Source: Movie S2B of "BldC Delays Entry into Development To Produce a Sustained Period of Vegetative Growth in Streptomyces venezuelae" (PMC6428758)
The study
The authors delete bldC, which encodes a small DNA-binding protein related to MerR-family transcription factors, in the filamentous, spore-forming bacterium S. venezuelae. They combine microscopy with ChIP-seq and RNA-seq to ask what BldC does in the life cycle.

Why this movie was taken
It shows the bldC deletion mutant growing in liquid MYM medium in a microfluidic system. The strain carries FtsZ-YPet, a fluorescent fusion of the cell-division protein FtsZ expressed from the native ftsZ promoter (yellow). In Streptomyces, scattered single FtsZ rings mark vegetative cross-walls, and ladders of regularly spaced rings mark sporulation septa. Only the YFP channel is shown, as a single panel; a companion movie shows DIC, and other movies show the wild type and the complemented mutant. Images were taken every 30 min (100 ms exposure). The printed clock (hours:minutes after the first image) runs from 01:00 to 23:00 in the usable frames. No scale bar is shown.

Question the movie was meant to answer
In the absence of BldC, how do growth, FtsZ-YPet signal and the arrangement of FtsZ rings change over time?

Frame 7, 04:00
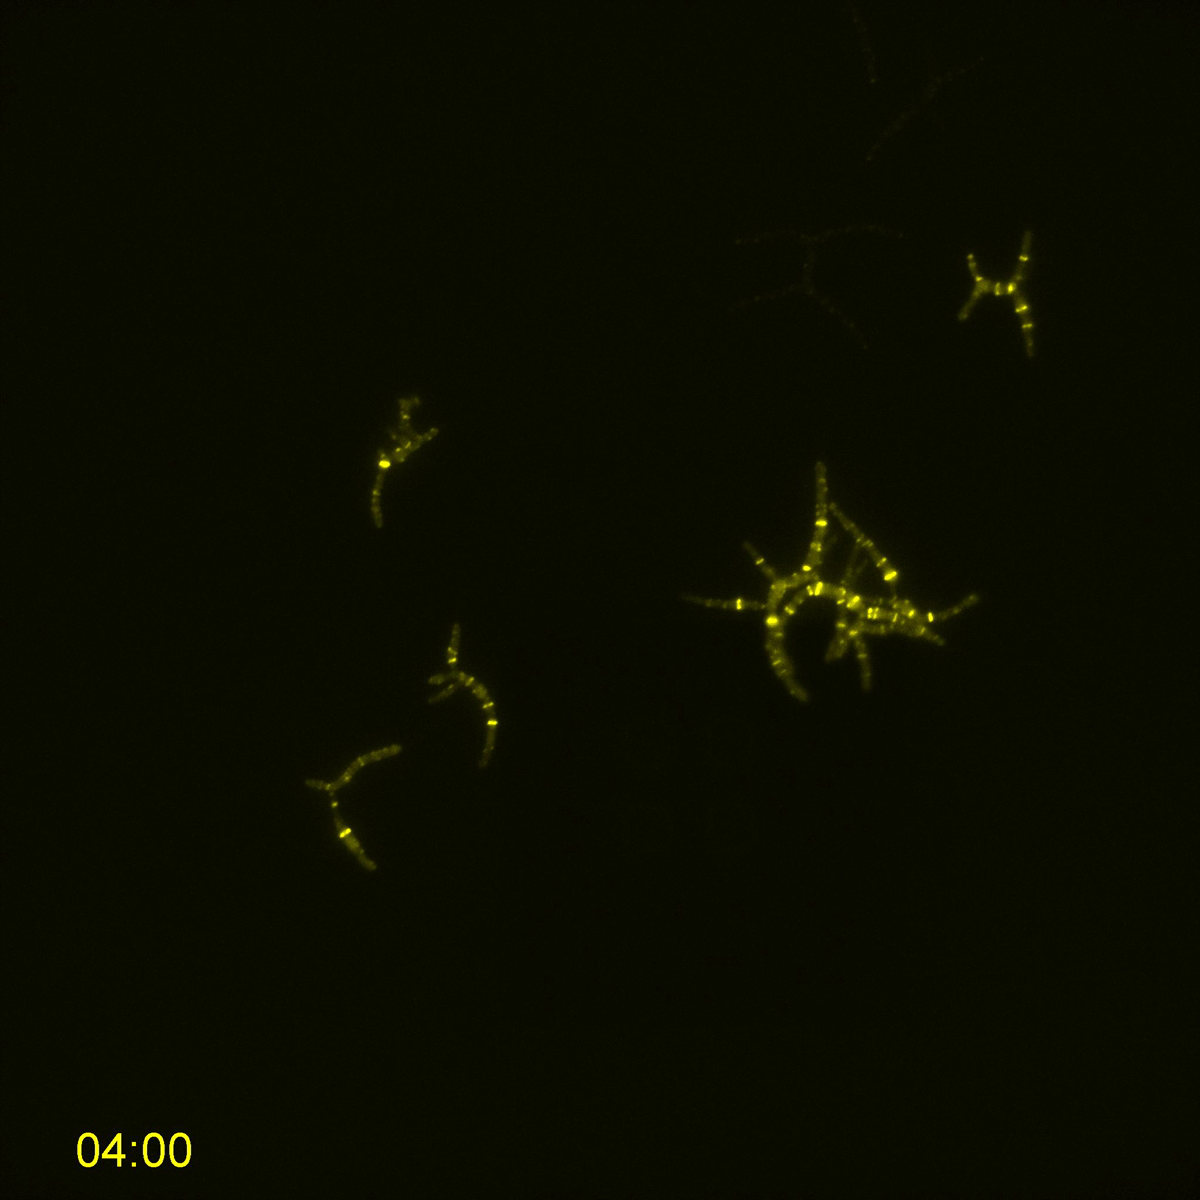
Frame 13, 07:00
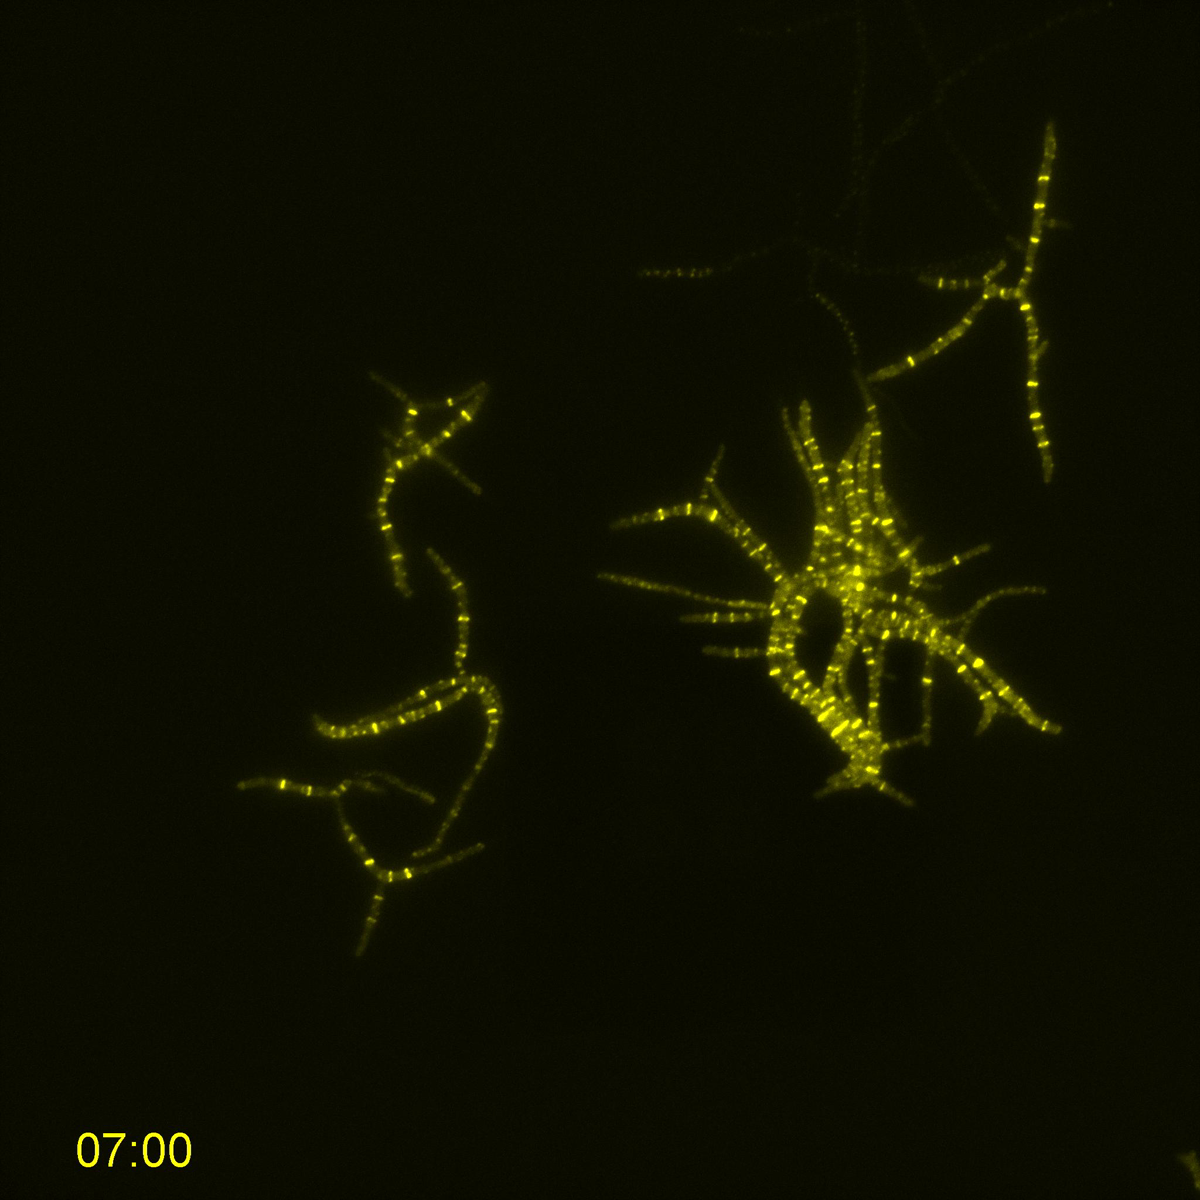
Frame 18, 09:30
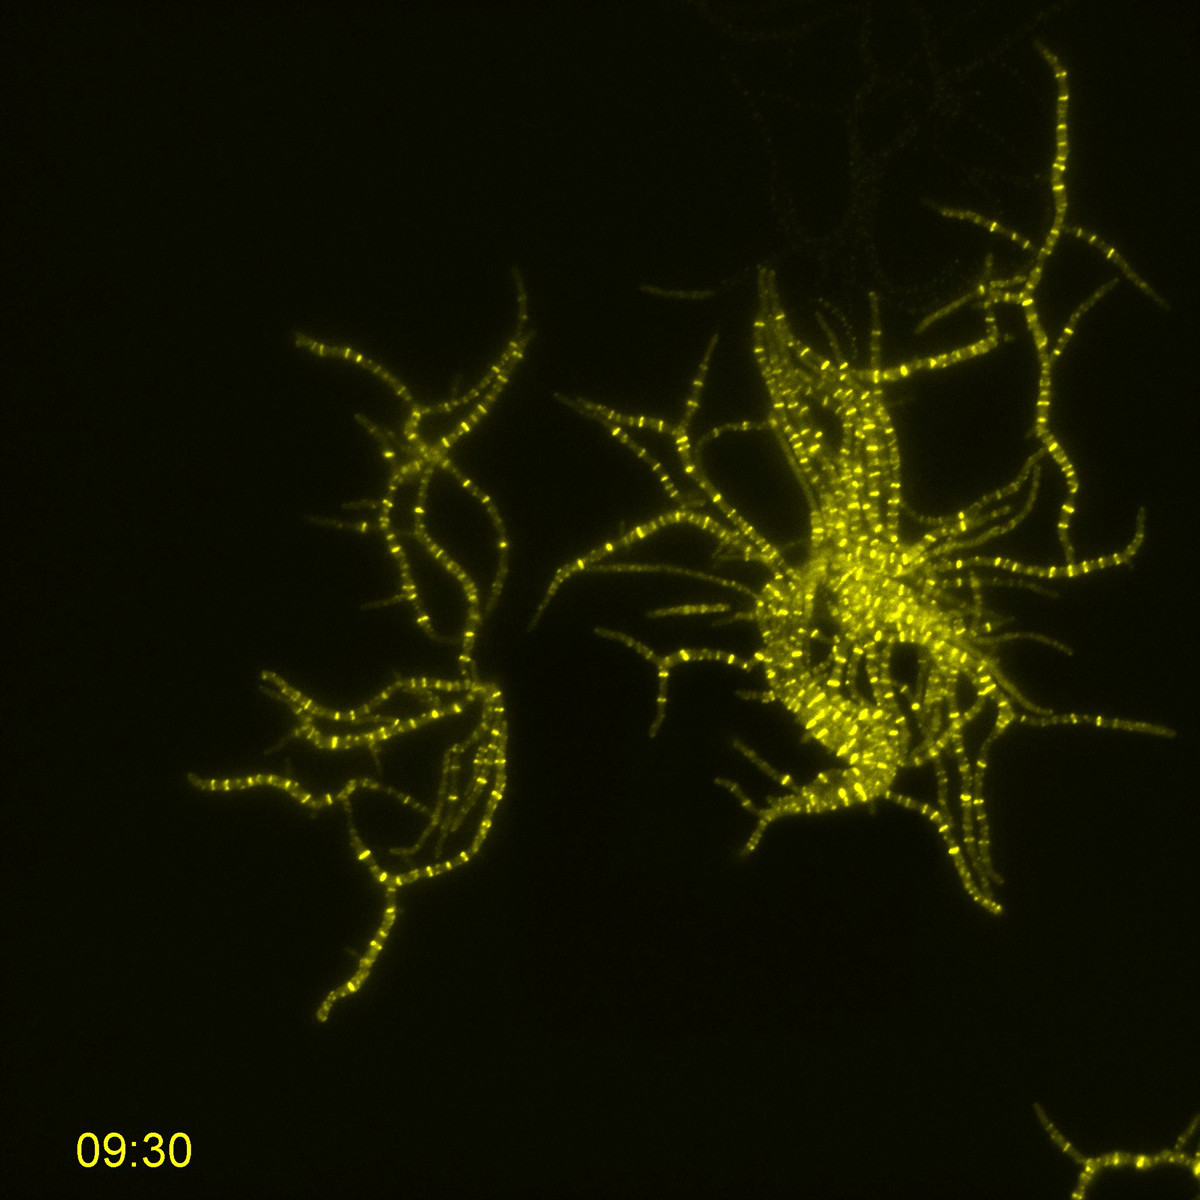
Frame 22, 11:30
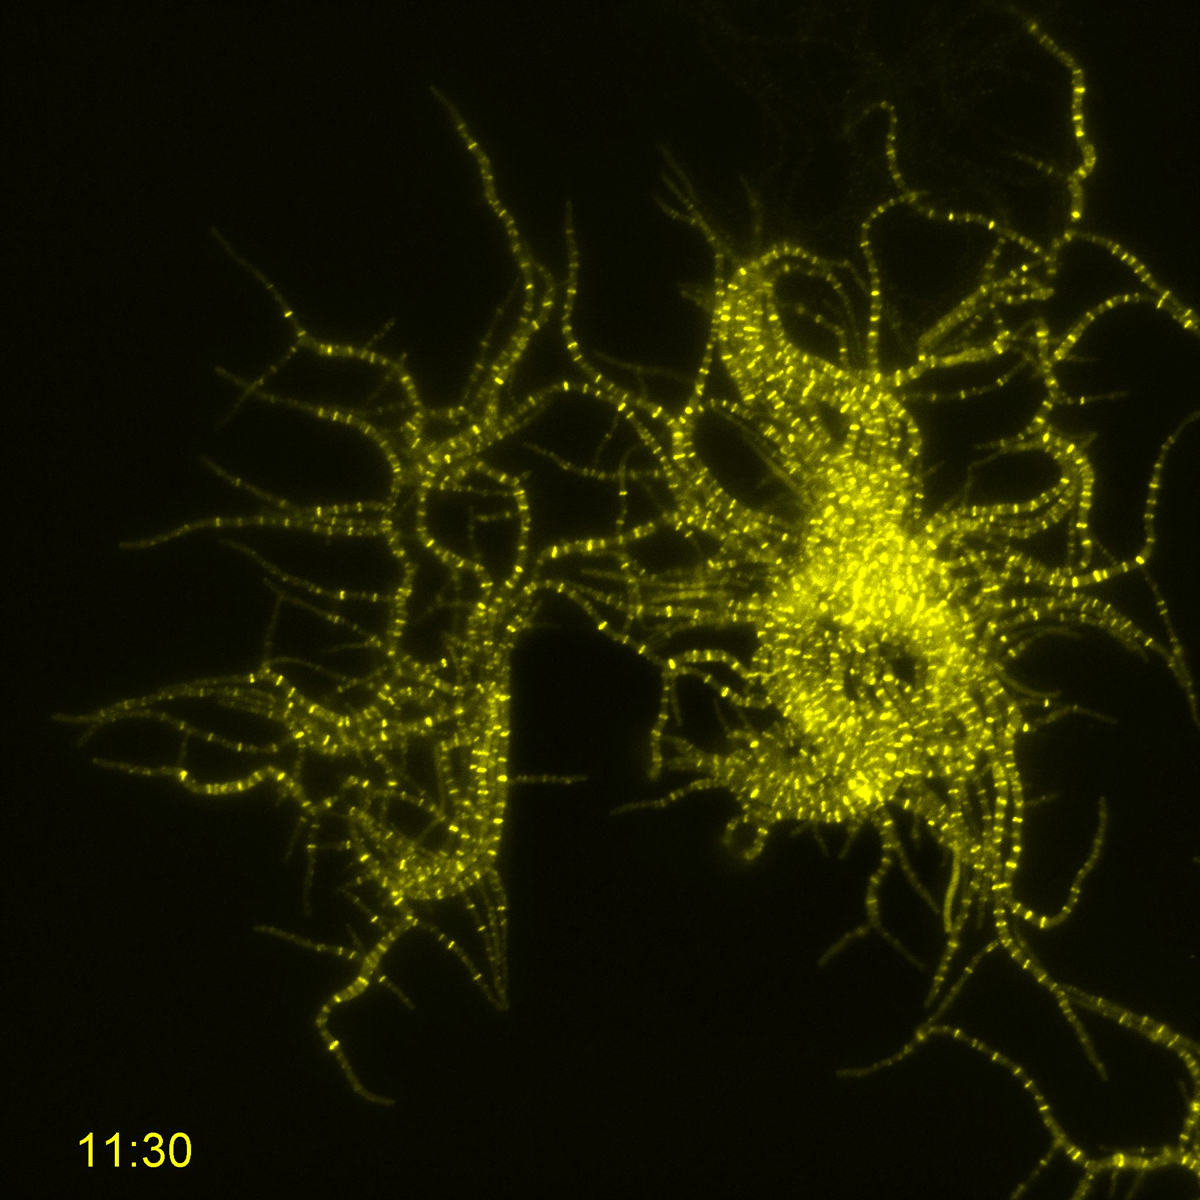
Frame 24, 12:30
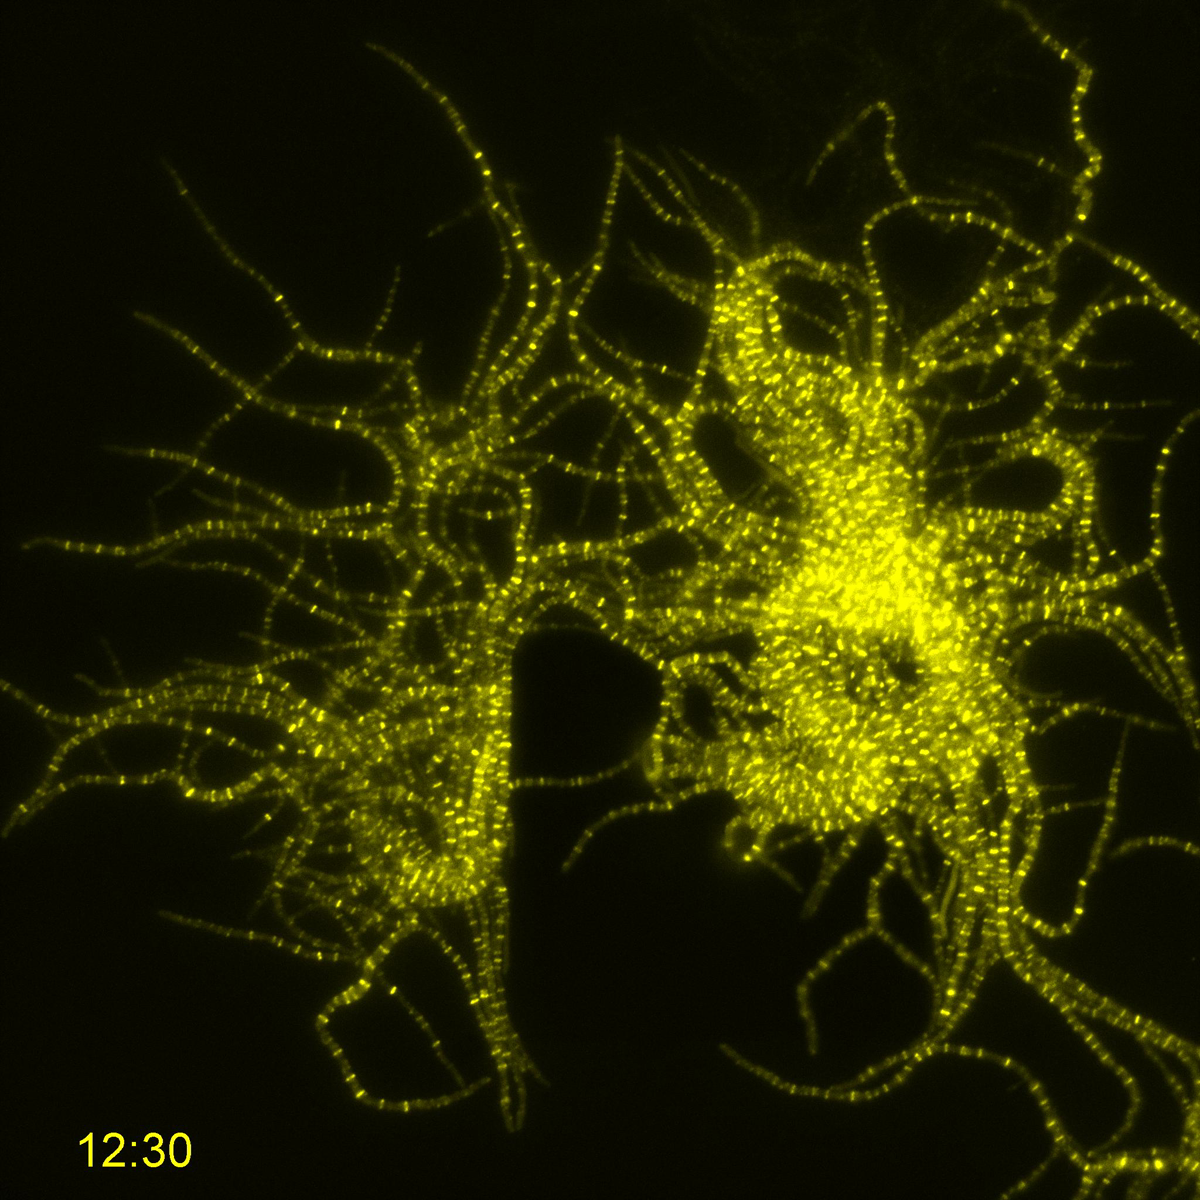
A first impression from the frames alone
Rings are laid down behind moving tips at a steady intermediate spacing, as if septation were tied to length added. Frames show tips advancing while rings appear in newly made wall. The extreme tip stays free of strong rings, and the notes measured a steady density about twice wild-type vegetative and about 60% of wild-type ladders. Established knowledge: wild-type ladders form after growth arrest. Inference: without BldC the hypha may run a length- or chromosome-coupled division rule (a fixed tip-to-first-ring distance), rather than simply starting sporulation early.

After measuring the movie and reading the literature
Division rings trail slow-growing bldC hyphal tips
In all eight traced Streptomyces filaments lacking BldC, strong cell-division rings formed about 5 µm behind tips that were still growing; in six traced normal or restored filaments they formed about 30 µm behind tips growing six times faster, so a ring may follow the tip after a similar time, although the evidence for time over length is mixed.

The first reader saw rings laid down behind moving tips in the bldC mutant at a steady intermediate spacing, and suggested division tied to length added. Not tested, because 30-min frames and the lack of a nucleoid marker forbid it: whether length, wall age or chromosomes set the position.

Seen: in 8 of 8 traced hyphae of one bldC movie, strong rings formed behind tips that kept advancing. Tips extend about 4.3 µm/h, the last strong ring lies 5.3 µm behind (CV 0.28), and wall less than half an hour old has no strong ring. DIC supports the tips. "Steady" fails: spacing varies (2.9 µm, CV 0.38), density rises with wall age, and 15 strong rings were inserted into older segments against 21 added beyond the last.

The controls change the meaning. Three wild-type and three complemented hyphae also place strong rings behind growing tips, at about 30 µm, with tips near 28 µm/h. Divided by speed, the lag is 2.3 frames in wild type, 2.0 in complement and 2.3-2.8 in mutant, roughly 1-1.4 h. One fixed length therefore cannot cover the three strains, and the trailing itself is not peculiar to bldC. I infer a wall-age lag, at about 0.4.

Several results go against it. Within the mutant, distance varies less than lag between hyphae at one threshold, more at another, equally at the third (arithmetic). The speed-distance correlation is not significant at the middle threshold. The control lags leave out 7 of 19 valid traces without a strong ring, one with 467 px bare, a slowed wild-type tip with a lag near 5.9 frames, and a junction ring near 0.8. Spacing in growth-time units differs, 0.73 against 1.3 frames. A simulated age lag with exclusion matches the compartment-size CV but puts rings farther back than seen.

The nearest paper opened, PMC4852455, has wild-type sporogenic rings becoming clear as growth stops. The source paper reports early ladders and late spores, with stills in Fig. 3, and in the passages read gives no tip speed, spacing or tip distance. Denser cross-walls are known from sepX overexpression, and early ladders from bldO and whiB strains. What is left as new is a measurement: slow bldC tips with near-ladder rings close behind, compared across three strains.

Limits: one movie per strain, few control hyphae, inferred pixel size, 8-bit display-scaled images. Fast imaging of tips at varied speeds would decide.

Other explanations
1) Fixed-length or compartment-size rule (first reader). For: apical compartment length when a ring appears is 79.5 px (8.8 µm), CV 0.20, ring near its middle; lower CV for distance than for lag at threshold 50. Against: simulated age lag plus exclusion gives CV 0.19-0.25 without a size rule; one fixed length cannot cover wild type, complement and mutant, though a strain-specific length could. The simulations put rings at 0.61-0.68 of the compartment from the tip, against about 0.55 observed, which goes against my model. About 0.25.
2) Early, asynchronous sporulation ladders with progressive filling (authors' reading). For: 15 insertions, density rising with age, derepressed division genes reported. Against: tips keep extending, whereas published sporogenic rings become clear at growth cessation. Can coexist with the lead reading. About 0.3.
3) Chromosome-coupled rule: no nucleoid marker, untested. In S. coelicolor the first oriC keeps 1.4 µm from the tip. About 0.05.
4) FtsZ-YPet dose slows tips: a far dimmer colony in the same field advances about 20 px/frame by eye, but its genotype is unknown. Unlikely, not excluded.

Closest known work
All read as passages, not in full.
Nearest: PMC4852455: S. venezuelae sporogenic hyphae extend 7.6 µm/h, FtsZ rises 42 min before growth stops, rings clear at cessation. Differs: in bldC, strong rings form during continued growth.
PMC6428758 (source): same movies, early ladders, no spacing or speed.
PMC8748795: wild-type cross-walls every 20-30 µm; constitutive sepX 10-15 µm with no visible growth or sporulation change. Same: denser vegetative septa. Differs: no tip-lag analysis in passages read. Its wild-type spacing exceeds my 10 µm strong-ring gap, so my ring gaps may overcount cross-walls.
PMC5485038: bldO mutant and whiB overexpression give early ladders.
PMC4990651: S. coelicolor young hyphae with Z-rings every 1.1 µm.
PMC5157956: constant tip-to-oriC distance.
PMC11481543: cglA, irregular ring spacing.
Left as new: the measured slow bldC tips and the tip-to-ring distance compared across the three strains.

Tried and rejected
Regular apical compartment size as proof of a sizer: not evidence, since age lag plus exclusion gives the same CV, although observed ring position fits that model imperfectly. Rings sliding outward as intercalary growth: rings 30-45 px from the tip shift +5.3±1.1 px per frame (n=19) against about 1 px at 45-120 px, but turnover at 30-min sampling and root-point error are not excluded; this also blurs wall age near the tip. Late frames of H4, H7, H8 and H9 were excluded as mistraced or altered; complement C4 failed to trace (29 px) and was dropped. No censored analysis of ring-free control traces was run.

